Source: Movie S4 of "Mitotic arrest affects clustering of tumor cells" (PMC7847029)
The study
The authors use live imaging and image analysis to study how MCF-7 human breast cancer cells cluster when they cannot attach to a substrate, and test the effects of drugs acting on mitosis, microtubules or actin.

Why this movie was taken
It is part of the tests of the actin cytoskeleton's role in single-cell shape during clustering. One MCF-7 cell stably expressing LifeAct-mCherry (a fluorescent actin reporter, shown in grey) is filmed in a PDMS micro-well coated with Pluronic to prevent adhesion. Latrunculin A (200 nM), which binds monomeric G-actin and disrupts actin filaments, was added just before seeding. Left: fluorescence image. Right: same cell with a white line marking the region used for shape measurements. Parts of other cells, background and debris may have been manually removed before analysis. Widefield, 10X objective, one image every 10 s; printed clock, apparently min:s, runs from 36:50 to 41:10 (its zero point is not stated). Scale bar 10 µm.

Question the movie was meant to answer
What does the outline of a single unattached cell do over time in the presence of latrunculin A?

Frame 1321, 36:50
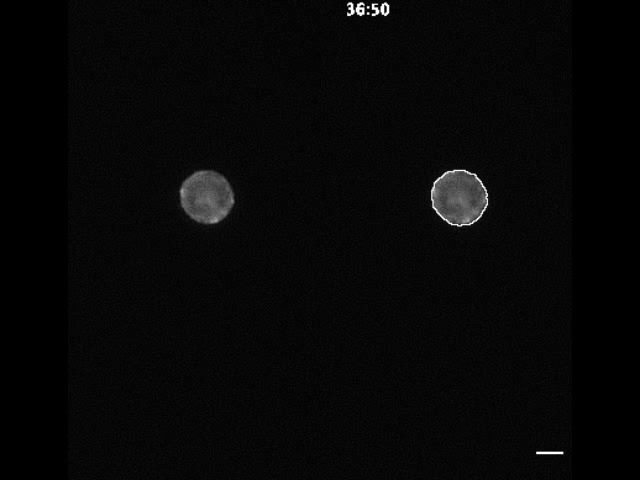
A detached MCF-7 epithelial cancer cell gets its shape mainly from its actin cortex, a thin filament mesh tethered to the plasma membrane and tensed by myosin II. With no substrate to grip on Pluronic-coated walls, it cannot spread, so cortical tension and internal pressure pull it toward a sphere. In other suspended cells, local weakening of the cortex or its membrane tethers lets pressure push out a bleb, which retracts once actin and myosin reassemble beneath it. Latrunculin A sequesters G-actin, starving filament assembly; a partial dose could leave a thinner or patchier cortex, while fuller disruption should remove the contractile force itself. The movie therefore asks whether the outline still deforms when actin turnover is impaired.

At this moment the cell is nearly round, about 20 µm across, with no bleb or protrusion, as expected when tension is even, or when too little contractility remains to deform it. LifeAct fills the cell body with only a faint, uneven rim and a few brighter patches at the edge, probably residual cortical filaments. The diffuse signal may include LifeAct that is unbound or on G-actin, but widefield blur adds to it, so one frame cannot show how much cortex the drug has removed.

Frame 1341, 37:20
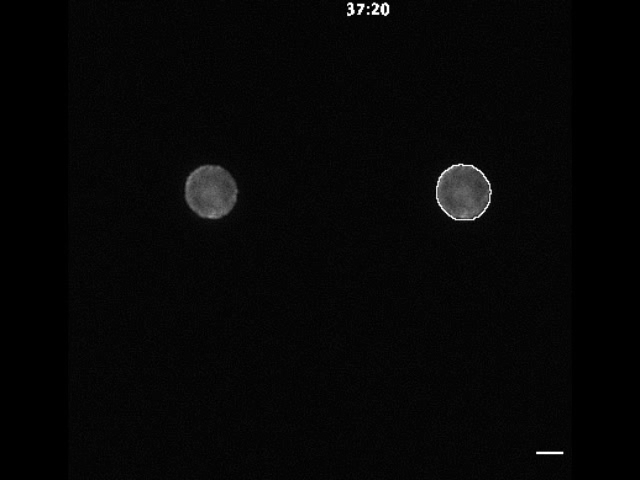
The cell stays nearly round for the whole 30 s, about 1.5 µm longer in one direction than across it. No bleb swells or retracts, and the small notches in the traced outline change from image to image at the limit of resolution, so they are not membrane events. In other cells blebs typically grow within seconds to tens of seconds and retract over a minute or so, so a large one at the visible edge should have shown up at this sampling. The quiet outline fits a cortex with too little contractility to rupture or pinch itself, but an intact, evenly tensed cortex would look the same.

The cell also shifts steadily by 2 to 3 µm without forming a leading edge. This is probably passive drift rather than migration. The brighter LifeAct patch at its edge and the side patch both move the same way around the rim, by roughly 10 degrees or a little more, as the side patch fades. That shared turn points to slow rolling; loss of residual filaments or a focus change could add to the dimming.

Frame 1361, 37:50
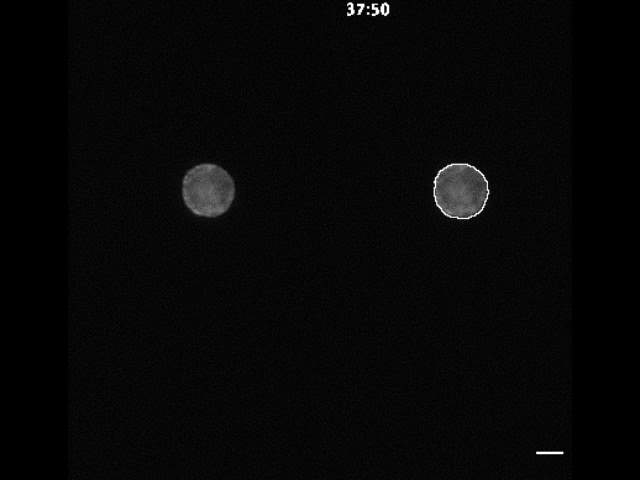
The cell stays nearly spherical for another 30 s, with its mean diameter unchanged at about 20 µm, so the quiet period now spans a full minute. That is long enough to have caught much of a typical bleb's growth and retraction as reported in other cells, at least for a large bleb at the visible edge. Its slight elongation eases from about 1.5 to 1 µm, and brief flat stretches in the traced outline do not persist, so there is no sign of a lasting local contraction. The simplest reading remains a cortex too weakened by latrunculin to build the uneven tension that deforms a cell, though this clip has no untreated cell for comparison.

The cell's net shift is only about 1 µm and includes a step back. It forms no protrusion that could propel it, so this is probably passive displacement with some jitter. The compact LifeAct patch at the edge becomes dimmer and more spread along the rim. Residual filaments may be dispersing, but slight rolling or a focus change could do the same.

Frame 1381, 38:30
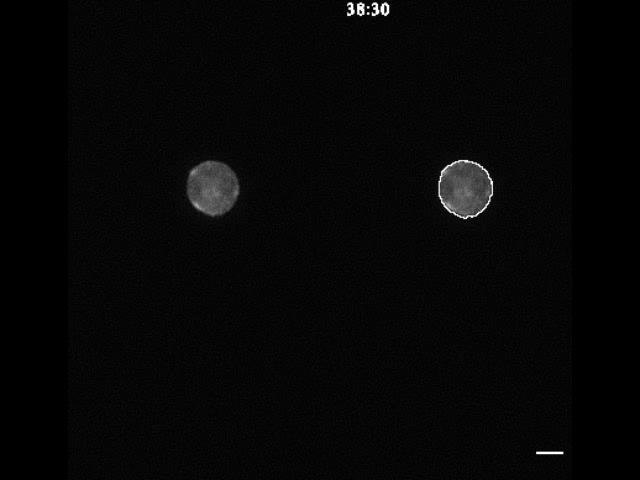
The cell forms no bleb in these 40 s, but it becomes slightly oval: it is about 1 µm longer than wide at 38:00 and about 1.6 µm by 38:30. LifeAct at its edge is not simply fading. A small bright focus appears at one shoulder by 38:10 and is still there at 38:30. A second, broader patch brightens farther along the same side from 38:20. This weakens the earlier suggestion that residual filaments are steadily dispersing.

Some actin probably persists as local clusters: in mouse fibroblasts and HeLa cells, 200 to 800 nM latrunculin A dissolves stress fibres but leaves micron-sized actin nodes (PMC5070803). Rolling could equally bring existing clusters into view. The sharp corner traced beside the first focus at 38:20 softens within 10 s, while the shoulder itself stays raised by about half a micrometre. That is too little to call a protrusion, and the bright focus could bias the edge outward. The slight elongation could come from weak residual tension or from a slightly uneven cell turning in view. Its roughly 2 µm displacement still looks like passive drift.

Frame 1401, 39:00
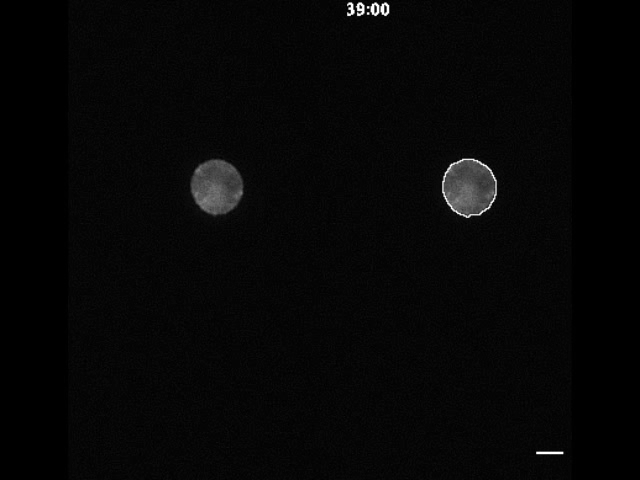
The cell reaches its greatest elongation so far, about 1.9 µm longer than wide at 38:50, or roughly 10 percent, and still 1.7 µm at 39:00. The change built up over several images while its projected area stayed constant, so it is a slow, slight deformation rather than a single-image notch. No bleb has swollen or retracted at the visible edge in 2 min 10 s, which makes it less likely that the clip simply fell between blebs.

The residual LifeAct patches rearrange at the same time. The shoulder focus sharpens at 38:40, again beside a small corner in the outline, and both weaken by 38:50. The broader patch on that side leaves the rim and gives way to weaker signal just inside it, while a spot becomes clearer near the opposite edge. Clusters carried around by a rolling cell could produce this pattern, as could actin clusters disassembling in one place and forming in another; 10 s sampling does not let us match them confidently. Weak, uneven pull from residual actin is a possible cause of the oval shape, but turning of an already uneven cell would also change its outline. The cell's 1 to 2 µm displacement still looks passive.

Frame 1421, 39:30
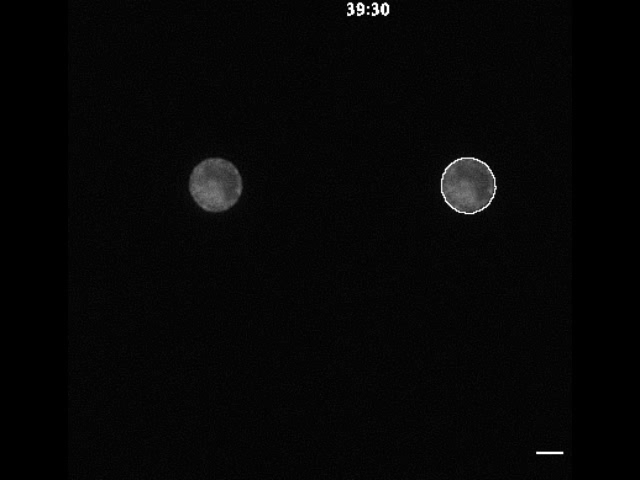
The cell rounds up measurably: it is about 1.7 µm longer than wide at 39:00, 1.3 at 39:10, 0.8 at 39:20 and 0.7 at 39:30. Its long dimension shortens as its short one widens, and its projected area hardly changes. A long axis simply turning toward the viewer would shrink the area, so a slight relaxation toward a sphere fits better. Membrane tension and internal pressure could restore the shape even with a weakened cortex; residual cortical tension could help, so the rounding does not show active contraction. By 39:30 the cell has gone 2 min 40 s without a bleb at the visible edge.

The LifeAct foci along one side are still faintly visible at 39:20 but blend into smoother signal by 39:30, while a weak spot persists near the opposite edge. The rim as a whole is hardly brighter than the cytoplasm just inside it here, so a focus shift or rolling probably hides part of the cortical signal; local filament loss also remains possible. The broad, uneven glow inside the cell probably reflects cytoplasmic reporter and cell thickness more than organised cortex. Displacement is only about 1 µm.

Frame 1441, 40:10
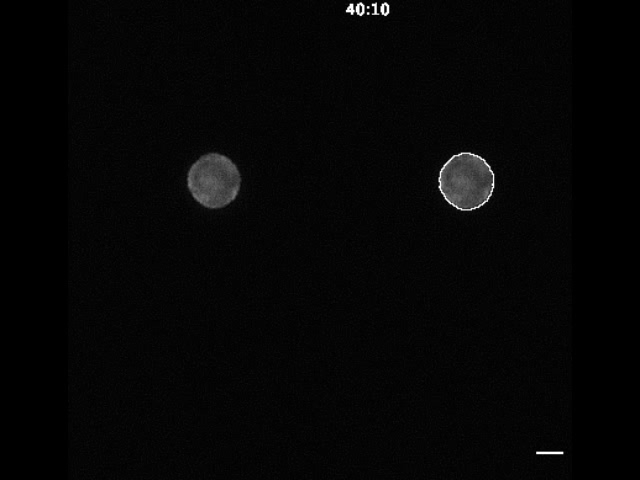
The cell keeps its spherical form for another 40 s, so the visible edge has now gone 3 min 20 s without a bleb or a change in size. At 40:00 the outline has short flat facets at two shoulders. One is gone by 40:10 and the other is less than a micrometre deep, so neither shows that the cortex is pulling inward. Longer quiet makes effective local contraction less likely, but it cannot tell how much filament is left.

Inside the cell, the LifeAct glow that was heavier on one side becomes more even and central by 40:10, while a small patch brightens at the rim from 40:00. The interior and rim patterns change over the same interval, which favours slow rolling or a focus change over local actin assembly alone. The rim patch could be the earlier edge spot carried round, or a new residual cluster. The cell's shift of about 2 µm, without elongation, again looks like passive drift.

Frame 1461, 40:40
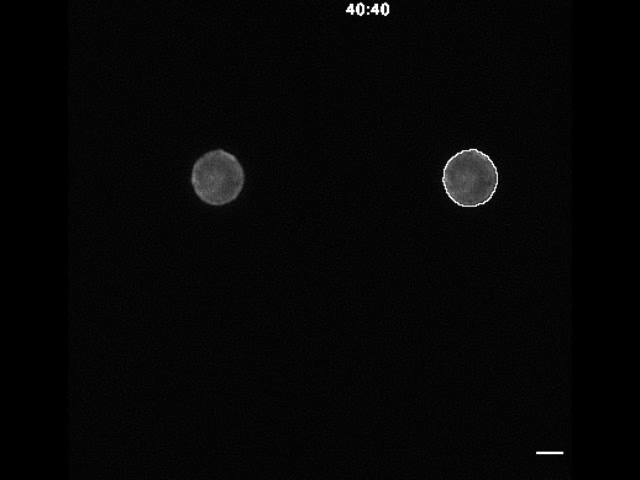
The cell stays nearly spherical for another 30 s, so its visible edge has gone 3 min 50 s without a bleb. It is about 1.4 µm longer along one axis by 40:40, partly because of a slight corner in the outline. That is less than the elongation at 38:50 and the corner is under a micrometre high, so it is not a protrusion.

LifeAct at the rim changes more than the shape. The patch seen at 40:10 fades by 40:30, and by 40:40 a brighter arc marks the shoulder beside the corner, with a clearer rim on the opposite side. The rim brightens slightly while the interior dims a little, so uniform bleaching does not explain the change; the cell's edge is probably coming into better focus or turning. Some cortical filaments probably remain, which would argue against complete actin loss. The 10 s sampling cannot separate rolling from local disassembly and assembly.

The cell barely moves for 20 s, then shifts about 1.5 µm in the last 10 s without a leading edge, so the movement again looks passive. The shoulder was already brightening before this step, so the step alone does not explain the clearer rim.

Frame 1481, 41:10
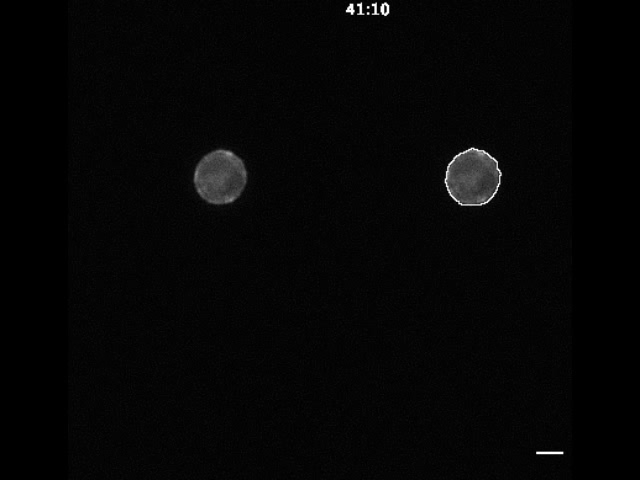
The cell ends the clip still close to spherical and nearly unchanged in size, with no bleb at its visible edge in 4 min 20 s. It is again slightly oval, 1.6 to 1.7 µm longer than wide. At 41:10 the traced outline becomes more angular, with a slight peak, a side nub and a flattened stretch, each about a micrometre or less. The LifeAct image shows no matching nub; only the shoulder beside the bright focus stays slightly raised, as it has been since 40:40.

The shoulder arc resolves by 40:50 into a compact LifeAct focus that stays at about the same place on the cell through 41:10. That makes fast rolling less likely over these 30 s. It is probably a residual actin cluster, so filament loss looks incomplete. In other cells LifeAct itself slows latrunculin-driven disassembly as its expression rises (PMC6397297), so the reporter may be protecting some filaments. A weaker patch near the opposite edge is clear only at 41:10, so new assembly, slight rotation and a focus change all remain possible.

Overall, the cell deforms only slightly and slowly, by up to about 10 percent, without protruding. This fits latrunculin leaving some actin but too little connected, contractile cortex for larger shape changes. Without an untreated cell in this clip, that cause remains an inference.

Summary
A detached MCF-7 cell takes its shape from internal pressure, membrane tension and the myosin-tensed actin cortex. With nothing to grip it rounds up, and uneven cortical tension, actin-driven protrusion or a local cortical break can then deform it. Latrunculin A sequesters G-actin, which should thin or disconnect that cortex.

From 36:50 to 41:10 the cell stays nearly spherical, about 20 µm across, with no bleb, spike or lobe. It is not perfectly still: it becomes slightly oval, about 1.9 µm longer than wide at 38:50 (roughly 10 percent), rounds to 0.7 µm by 39:30, and is 1.6 to 1.7 µm longer again at the end.

LifeAct shows a diffuse interior, a faint rim and changing patches. One shoulder focus appears at 38:10 and weakens by 38:50. Another sharpens by 40:50 and lasts to 41:10. The rim as a whole fades into the interior by 39:30 and stands out again by 40:40, so focus or rolling contributes. Some filaments probably remain, too few or too poorly connected for large deformations.

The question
The movie clearly answers the descriptive question for this cell: with latrunculin A present its outline stays nearly round and free of protrusions, with only slow deformations of up to about 10 percent. The images at 36:50, 37:50, 38:50, 39:30 and 41:10 show this range. Small corners and flat stretches are about a micrometre or less; the side nub and flat stretch traced at 41:10 are gone 10 s later.

Whether the drug causes this is supported but not proved. In the companion movie, an untreated MCF-7 cell over the same clock interval has a bright LifeAct-rich pole that keeps putting out and reshaping spikes and lobes, with a length-to-width ratio of about 1.1 to 1.4 against 1.03 to 1.10 here. An intact, evenly tensed cortex is therefore not what that control shows. A cell treated with the Arp2/3 inhibitor CK666 is also fairly round but still extends short thin spikes, so spikes of that kind can be recorded by this imaging. Each condition is one cell, there is no pre-drug view, and events above or below the projected edge could be missed.

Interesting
Compact LifeAct foci remain at the rim, especially from 40:50 to 41:10. They could be residual filament clusters or membrane folds. In fibroblasts and HeLa cells, 200 to 800 nM latrunculin A leaves micron-sized actin nodes (PMC5070803), and LifeAct can itself slow latrunculin-driven disassembly (PMC6397297). I am moderately confident the foci are real, but less so that they are F-actin. Phalloidin staining, a membrane marker, a dose series and cells without LifeAct would test this.

The slow ovalling and re-rounding may be weak residual cortical tension followed by relaxation. From 39:00 to 39:30 the long dimension shortens and the short one widens at constant area, which a long axis turning toward the viewer would not give. Confidence in the shape change is moderate to high, in its cause low. Confocal volumes of a membrane dye, with and without myosin II inhibition, would separate these.

The cell ends about 9 µm from its start, with no visible polarity. It drifts the same general way, mostly at 2 to 3 µm per minute, for most of the hour-long recording; neighbours that enter later move with it, and the untreated and CK666 cells also drift this way. Shared drift of the stage, device or fluid is therefore much more likely than migration. Confidence is high that the movement is passive, low about which source. Beads and well-edge landmarks would tell them apart.

